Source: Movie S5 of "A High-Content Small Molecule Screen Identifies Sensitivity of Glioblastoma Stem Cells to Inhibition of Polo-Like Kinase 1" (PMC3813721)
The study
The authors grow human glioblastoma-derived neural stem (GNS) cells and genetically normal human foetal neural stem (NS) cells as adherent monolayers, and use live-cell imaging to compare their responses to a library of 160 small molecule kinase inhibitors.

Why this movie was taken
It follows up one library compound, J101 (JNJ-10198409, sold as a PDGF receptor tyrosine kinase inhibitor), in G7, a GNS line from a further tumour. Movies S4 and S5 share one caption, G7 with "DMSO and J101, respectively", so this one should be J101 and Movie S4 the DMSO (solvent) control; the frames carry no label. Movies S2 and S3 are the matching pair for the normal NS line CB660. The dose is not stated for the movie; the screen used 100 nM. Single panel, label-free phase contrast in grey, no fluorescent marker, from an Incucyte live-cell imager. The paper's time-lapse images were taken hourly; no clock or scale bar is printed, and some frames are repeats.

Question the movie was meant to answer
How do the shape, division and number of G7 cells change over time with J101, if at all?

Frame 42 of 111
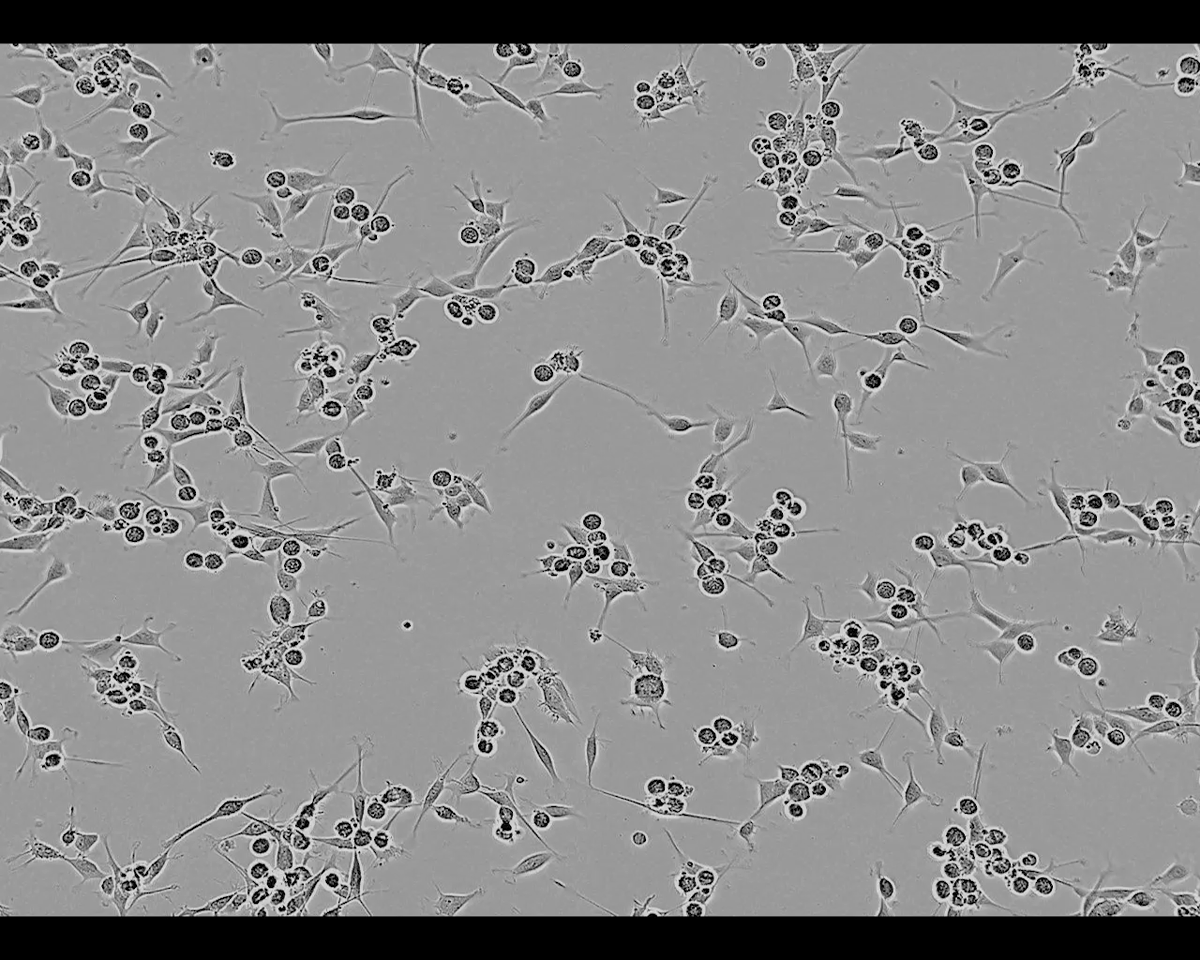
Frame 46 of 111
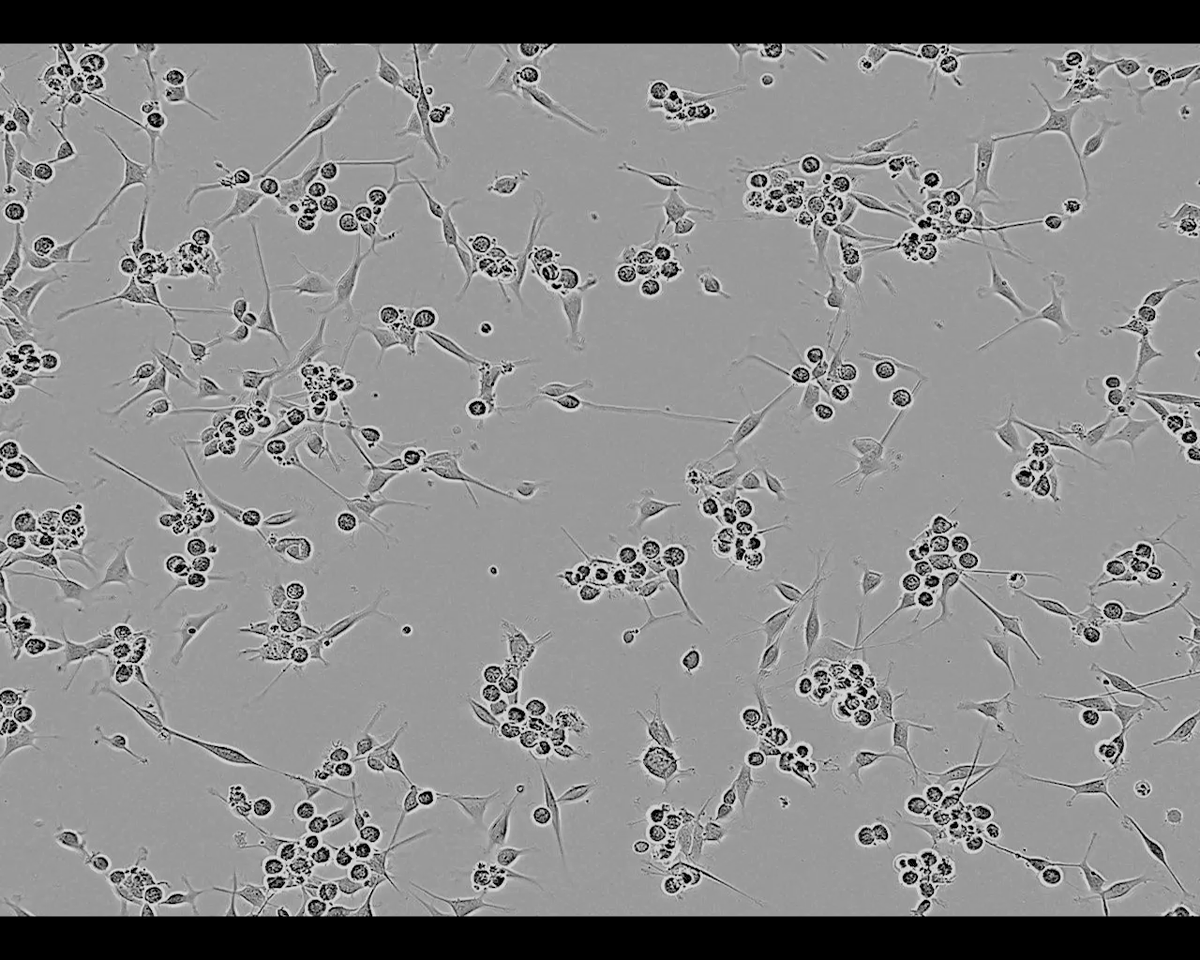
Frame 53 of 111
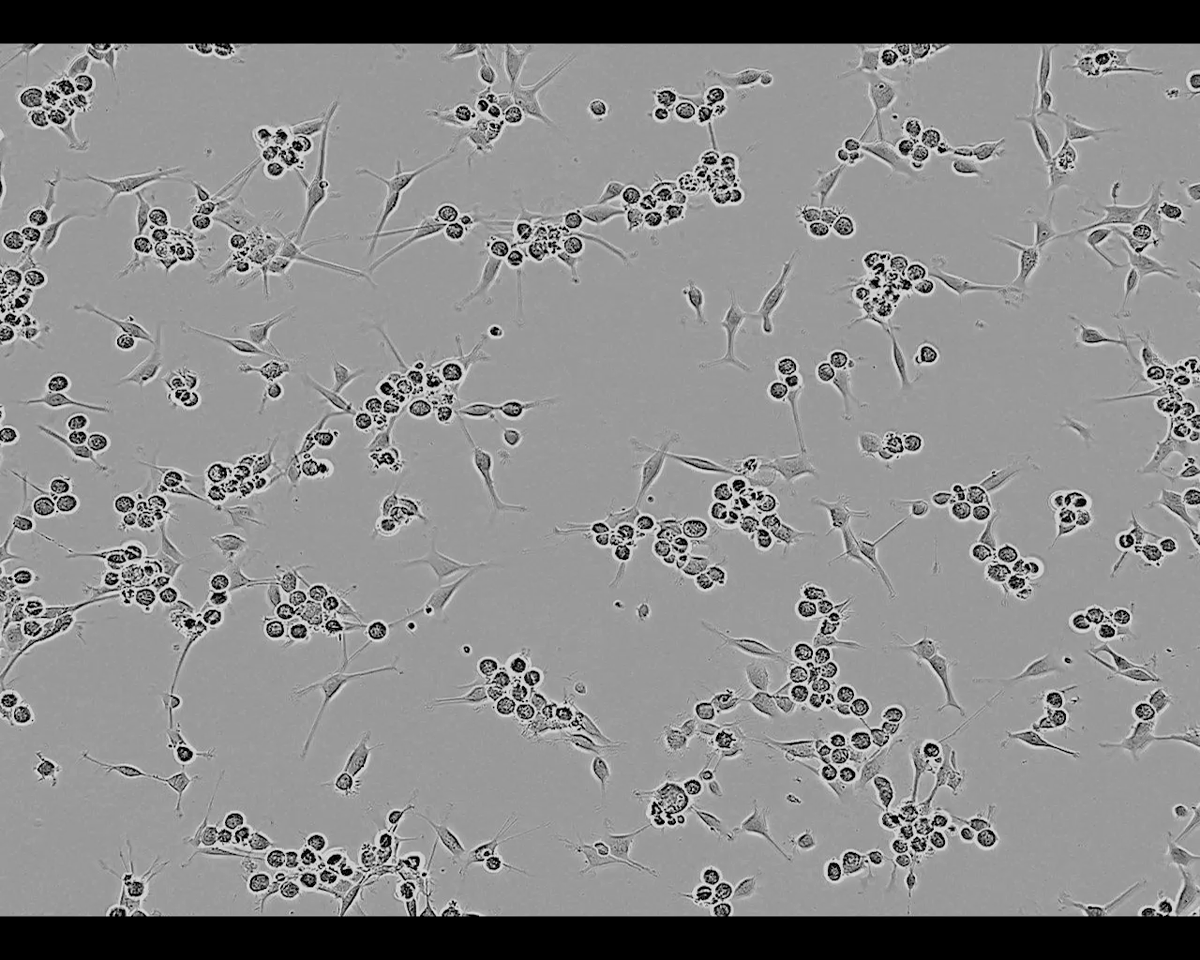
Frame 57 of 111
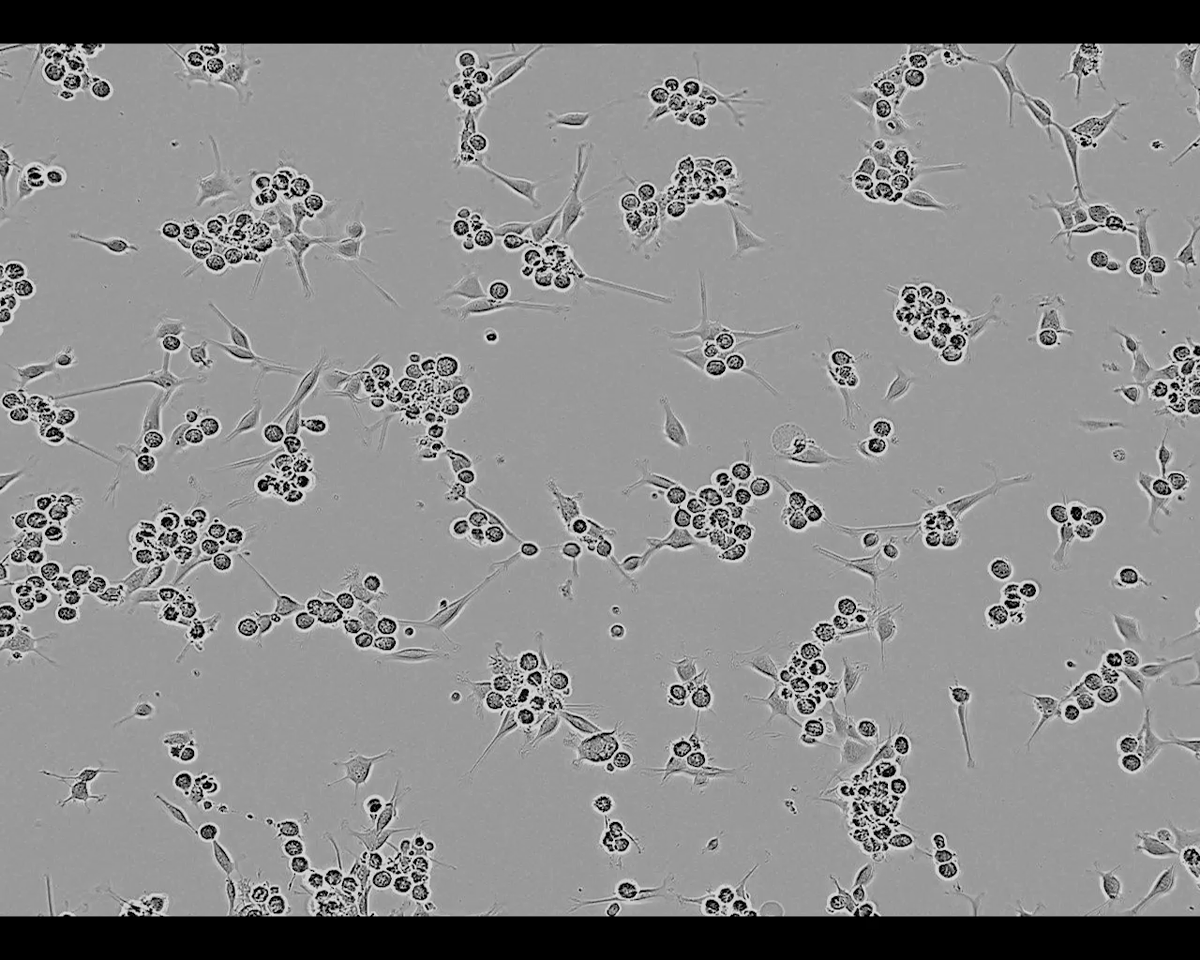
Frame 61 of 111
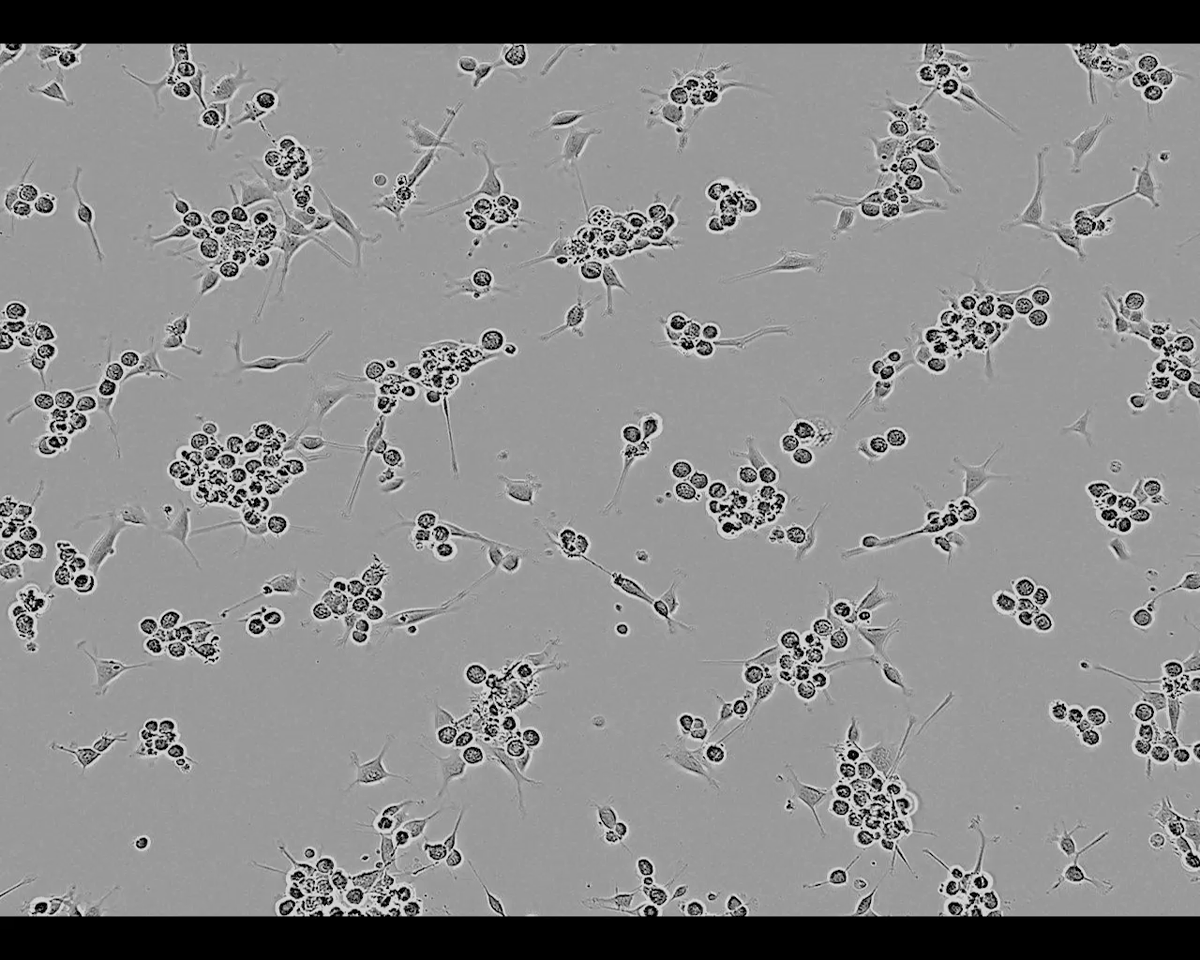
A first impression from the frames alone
Rounding stops short of the whole population: a spread minority persists. Seen: smooth round cells rise from about 30 to about 205 by frame 42, then hold near 230-250 until about frame 91 (notes' counts), while migrating flat cells remain throughout. Inference: if every cell cycled and arrested firmly, flat cells should keep being depleted. The plateau means either a slow-cycling or drug-tolerant fraction, or a balance between entry and exit. Single cells rounding at frames 74-76 and re-spreading then rounding again at frames 83-87 show that traffic still occurs both ways. A tolerant fraction would matter for stem-like tumour cells.

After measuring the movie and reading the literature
Flat tumour cells dwindle, then return under drug
In the one drug-treated tumour movie, spread-out cells are not a steady surviving minority: they keep dwindling, reach a low point about two-thirds through, then roughly double, and the movie cannot show where the returning flat cells come from.

Under J101, G7 glioblastoma stem cells round up without finishing division. The first reader saw rounding stall near frame 42 while a flat minority persisted, and proposed a tolerant fraction or a balance of entry and exit.

What cannot be shown comes first. There is no cell-cycle marker and no second G7 + J101 movie, and single-cell tracking failed: of 9 nearly isolated dark cells, 0 gave a clean round-to-flat exit, and most were lost within a few images. The origin of the late flat cells is therefore inference.

What is seen, in one field, is a time course. The movie has 52 distinct images. Round cells number 283 at frame 42, 340 at 74 and 323 at the end, so rounding slows but does not stop at 42. Flat cells are always present but not steady: their area falls from 12.2% at frame 44 to 6.7% at 74, then reaches 12.6% at 109. Spread-cell bodies go 114, 69, 172 at the same frames. The trough and recovery appear in 9 of 9 threshold settings and 6 of 6 subfields. A fixed tolerant fraction would not fall that much during the claimed plateau. DMSO G7 and both normal-cell movies, 0 of 3, show no such trough.

The drain fits continuing entry into arrest. The refill may be arrested cells leaving by slippage or abnormal division. One cell is a probable example: flat at 74, round from 76, cleanly round to 91, then in a clump where a spread cell appears at 109. But several measurements go against simple exit. Spread bodies rise by about 95 while round cells stay near 333, and the loss rate of isolated round cells does not rise late. Growth of the remaining flat cells, or cells emerging from clumps, would fit that imbalance. The paper's spindle counts show no bipolar spindles in J101 up to 24 h, which weighs against normal division at least early on.

The paper already holds part of this: about 28% of G7 nuclei are mitotic at 24 h, G179 mitoses peak and decline, and a G144 cell divides in J101. The nearest opened outside paper shows transient arrest and exit in HCT116 under BI 2536; fibroblasts behave similarly.

Verdict: persistence is real but misdescribed, two-way traffic is plausible and unproven, and a drug-tolerant stem fraction is not shown.

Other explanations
1. Growth or division of cells still flat at the trough, including waning drug effect (about 25%). For: total detected bodies rise with no loss of round ones; a G144 cell divides in J101 in Figure S2. Against: no bipolar spindles to 24 h; many late flat cells sit at clump edges beside round cells.
2. Cells hidden in clumps re-emerging, debris counted as round, or detector splitting of spread cells (about 20%). For: clumps are dense, and it would explain an unbalanced rise. Against: flat area and body count agree, 9 of 9 settings, stable background noise, visible by eye. Area could still rise if existing flat cells spread wider, but the body count argues against that alone.
3. Fixed slow-cycling or drug-tolerant fraction as main cause (about 10%). For: flat cells never reach zero. Against: spread bodies fall from 114 to 69 within the claimed plateau. A small tolerant remainder at the trough stays possible.
4. Net migration into the field: rise in 6 of 6 subfields makes a one-sided influx unlikely, but it is not excluded.

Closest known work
Nearest opened: PMC4218841 (passages): HCT116 in BI 2536 time-lapse shows transient arrest, then exit, presumed slippage, and often senescence. Same kind of fate; other line and drug.
PMC2945759 (opened, passages): BI 2536 arrests at most about 50% of rat cardiac fibroblasts (about 63% of HeLa), temporarily, then death or slippage.
PMC5828226 (opened, passages): volasertib gives G2/M arrest, polyploidy and apoptosis in glioma stem cells.
PMC3813721 (source, opened): incomplete arrest, G179 peak and decline.
Listing only: PMC3006339 (slippage versus death), PMC6720056 (glioma stem lines under Aurora inhibition exit mitosis without division), PMC6162497 (JNJ-10198409 gives G2/M arrest and later death in glioblastoma cells).
Left as new: only the time course in one G7 + J101 field, a flat-cell trough near frame 74 and a doubling after it.

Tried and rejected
First area mask with hole filling merged flat cells with enclosed background. Loss rate of isolated round cells: 0.26-0.37 early, 0.06-0.27 later, small numbers, no exit wave. Fate strips: 0 of 9 clean exits, most tracks lost. Fitted radius unchanged (7.4-7.6 px) but the detector saturates near its smallest radius. Back-tracing flat cells from the last frame failed because cells move many diameters per image. The first reader's exact cell at frames 83-87 was not identified; the giant cell is a candidate. A stronger slippage claim was cut after the balance test in a check.

